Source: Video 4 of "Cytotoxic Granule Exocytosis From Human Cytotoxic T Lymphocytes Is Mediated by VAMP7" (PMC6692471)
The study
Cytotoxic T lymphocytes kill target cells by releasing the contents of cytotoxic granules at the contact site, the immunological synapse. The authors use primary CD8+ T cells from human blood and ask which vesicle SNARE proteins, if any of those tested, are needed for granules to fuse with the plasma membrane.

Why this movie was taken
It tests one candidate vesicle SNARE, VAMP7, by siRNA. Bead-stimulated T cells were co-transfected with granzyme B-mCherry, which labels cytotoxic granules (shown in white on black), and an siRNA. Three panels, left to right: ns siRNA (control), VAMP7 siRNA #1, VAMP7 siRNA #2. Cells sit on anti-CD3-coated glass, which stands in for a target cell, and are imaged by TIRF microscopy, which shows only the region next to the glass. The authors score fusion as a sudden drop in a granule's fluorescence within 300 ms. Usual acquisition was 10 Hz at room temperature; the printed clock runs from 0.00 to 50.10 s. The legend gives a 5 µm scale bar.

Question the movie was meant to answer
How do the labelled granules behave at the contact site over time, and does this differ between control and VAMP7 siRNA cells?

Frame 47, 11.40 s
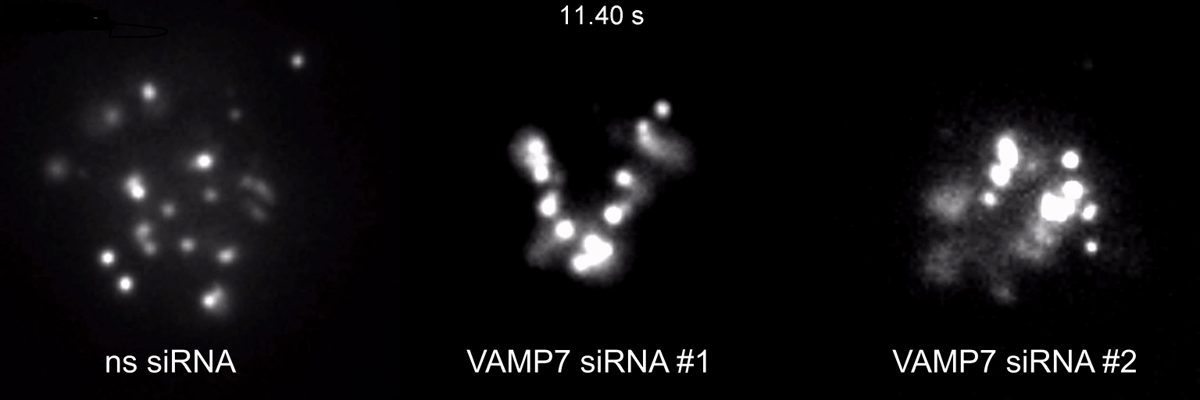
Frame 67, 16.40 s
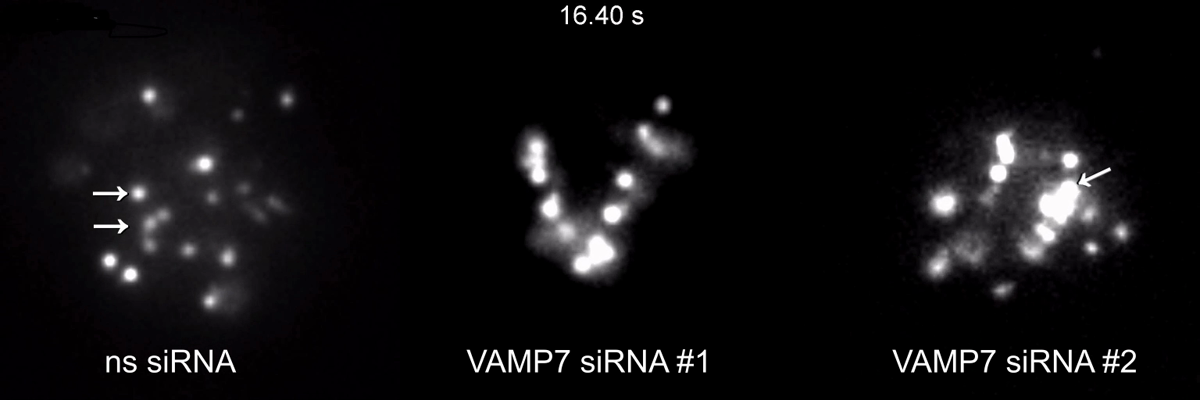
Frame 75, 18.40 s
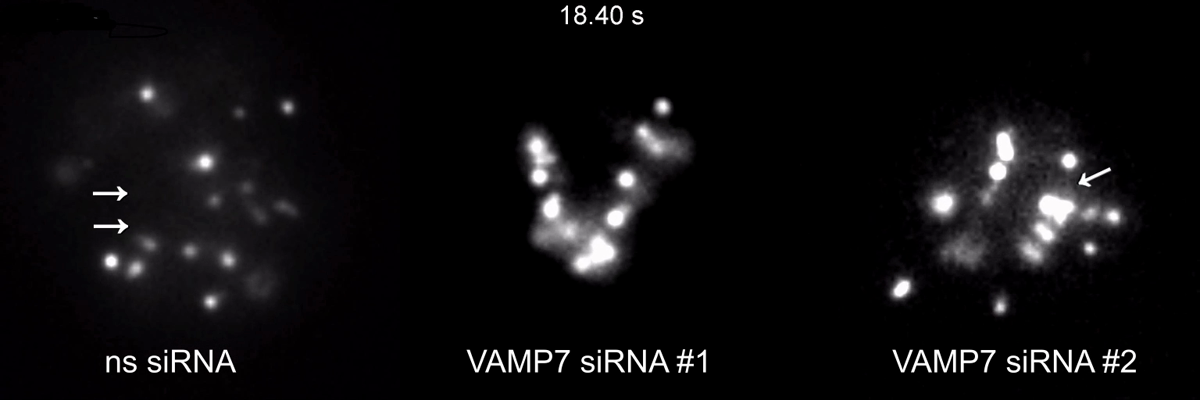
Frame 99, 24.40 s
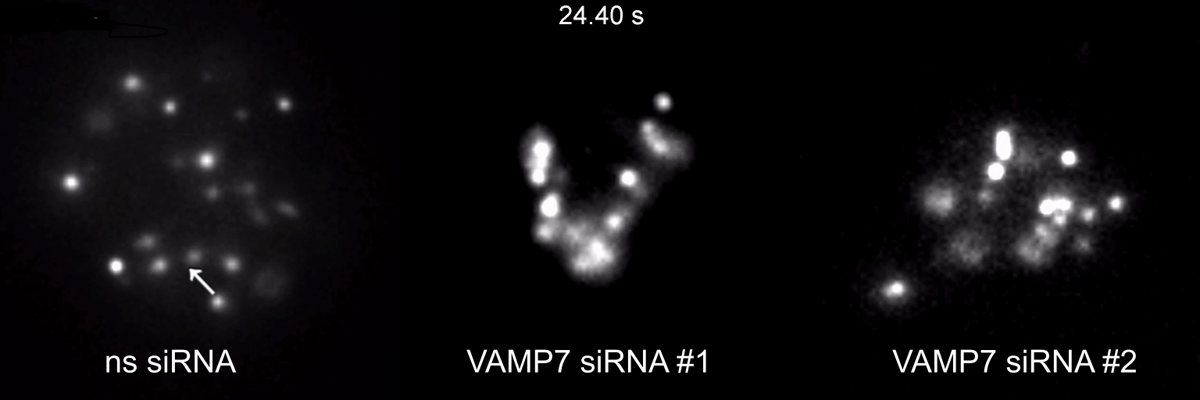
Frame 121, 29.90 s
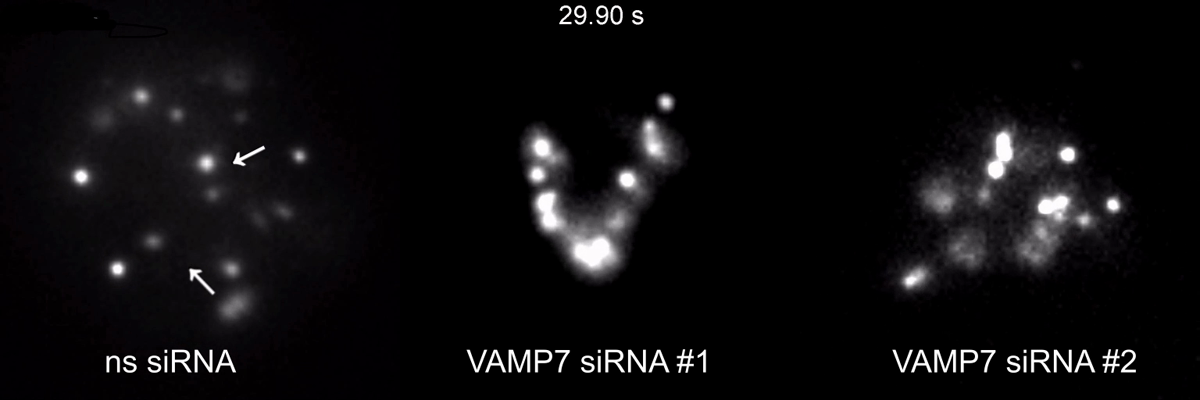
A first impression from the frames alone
One control granule can be followed from arrival to release: it sharpens at the edge, waits, moves inward, then disappears about one granule width from a site used about 2.5 s earlier. Seen: the hazy edge granule that becomes compact by about 9.4 s appears to be the same one that barely moves until about 21 s, then moves steadily inward until about 27 s. It stops beside the place where the arrowed granule was lost at 25.9-26.4 s, and is itself lost at 28.7-28.9 s with a faint diffuse brightening. The notes describe the arrival, the closing neighbour and the loss, but do not link them as one granule with a visible dwell of about 19 s. Inference: arrival at the edge may not be enough for release. A second lateral step to a permissive site, with clustered syntaxin/Munc13-4 or cleared actin, may come first. A chance encounter on a crowded membrane is the simpler alternative.

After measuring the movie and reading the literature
One granule lands, wanders inward, then vanishes
In one control cell a single killing-granule spot can be followed from landing on the membrane, through pauses and inward movement, to its sudden loss about 19 s later, which is known granule behaviour; it abruptly dims and jumps part-way, so it may not be one granule, and it does not end at a site already used.

The question is whether one cytotoxic granule can be followed from landing to release, and whether it must first move to a second, permissive site. Two tests would settle it: tracking in unsaturated 10 Hz data, and imaging of docking proteins or actin. Neither was available, so mechanism is untested.

What is seen, in 1 spot of 1 cell: a haze at the lower-left edge sharpens between frames 37 and 38, and linking carries one spot unbroken from frame 35 to 116. It is lost in one frame step at about 28.8 s, leaving a faint residue. Dwell is about 19.5 s. Fusion is inferred; this loss is not among the three events in Fig 5C.

Three details fail. The granule first moves at about 14 s and swings back before its inward run. The loss sites are 26 px apart, about 2.4 granule widths. The granule had nearly reached its final place before the neighbour was lost, so it did not travel to a used site.

Single identity is insecure. Between frames 69 and 70 the spot loses about 40% of its fitted amplitude and jumps over 5 px. Of six comparable mid-track drops it alone has a jump above 4 px. It coincides with three neighbours vanishing, and the published 10 Hz panels seem to show it. Overlapping granules, a depth change and partial release remain possible; later recovery of brightness favours depth.

A required second step is not supported, but the evidence is mixed. Seven of eight losses in this cell, and two of two scored in Video 2, came from granules that had hardly moved. In Video 1, however, three of five detected losses, including one of two arrowed, followed moves of 15-19 px. Losses here are clustered against wide candidate sets (p<0.02) but not clearly against bright granules in the innermost region (p=0.24 for all eight), where power is low. A favoured interior region is likely; a reused site is not shown.

Dwells of this length and stop-and-go movement are known in the same cell type and label: mean dwell 28.5 s, with no mobility difference between fusing and non-fusing granules (PMC4546685). Localised degranulation is also known (PMC9184626, PMC3172191). In the parts read, the source paper counts fusions and gives no dwell or position analysis.

Verdict: a real, ordinary granule history with one unexplained brightness step. Low interest.

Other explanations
About the f69-70 step (exclusive, sum 100%): (1) two overlapping granules, one lost or separated, about 35%. For: amplitude drop, jump, two-spot shape, coincidence with three losses in f69-71. Against: no spot at the f70 position in f69; brightness partly recovers. (2) Depth change or tilt of one granule or linked pair in the evanescent field, about 50%. For: partial recovery without a new arrival, elongated shape kept while moving. Against: timing with the burst. (3) Partial release from one granule, about 12%. Against: jump and recovery. (4) Focus, splice, bleaching or encoding, about 3%: the left neighbour is steady.
About the end and the inward run: (5) required lateral step to a permissive or reused site, about 10%. For: clustering under loose candidate sets, movement before 3 of 5 Video 1 losses. Against: 7 of 8 losses here and 2 of 2 in Video 2 without it; it stopped about 24 px away before the neighbour was lost. (6) Final loss is undocking and not fusion, about 10%: loss takes one step of about 0.25 s with no defocused disc persisting, unlike arrival. (7) Chance movement in a favoured interior region: part of the best reading.

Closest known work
PMC4546685 (passages opened) is nearest: human CTLs, granzyme B-mCherry, TIRF; 101 fusing granules with dwell from <1 s to 239 s, mean 28.5 s; still spells mixed with movement; fusing and non-fusing mobility indistinguishable. Differs in using whole-cell patch clamp with fixed Ca2+. Left as new: only the single mid-track dim-and-jump during a burst of neighbour losses, unexplained. PMC9184626 (passages opened): degranulation clusters near ICAM/antigen spots and integrin force zones, so favoured regions are known; different marker and mouse cells. PMC3172191 (passages opened): NK degranulation in actin hypodensities; only a subset of approaching granules degranulates. PMC7273742 (passages opened): mouse CTL fusion as a rapid mCherry drop with a dispersing cloud. PMC3172219 and PMC2943471 seen as search results only.

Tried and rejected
Lateral step as a general prelude: 1 of 8 losses here, 0 of 2 in Video 2, but 3 of 5 detected (1 of 2 arrowed) in Video 1, so mixed and not established. Clustering by permutation: strong with wide candidate sets, weak inside 90 px, where power is low; hand-picked losses, post hoc, one cell. Static second granule uncovered by loss of a brighter one: inadequate, because f70 is brighter than f69 at the new position. Repeated frames: none. The first scan of Videos 1-2 returned nothing and the second did not reach Video 2; Video 2 was followed at its arrows, where the second loss leaves a spot a few px away and the third was not scorable.

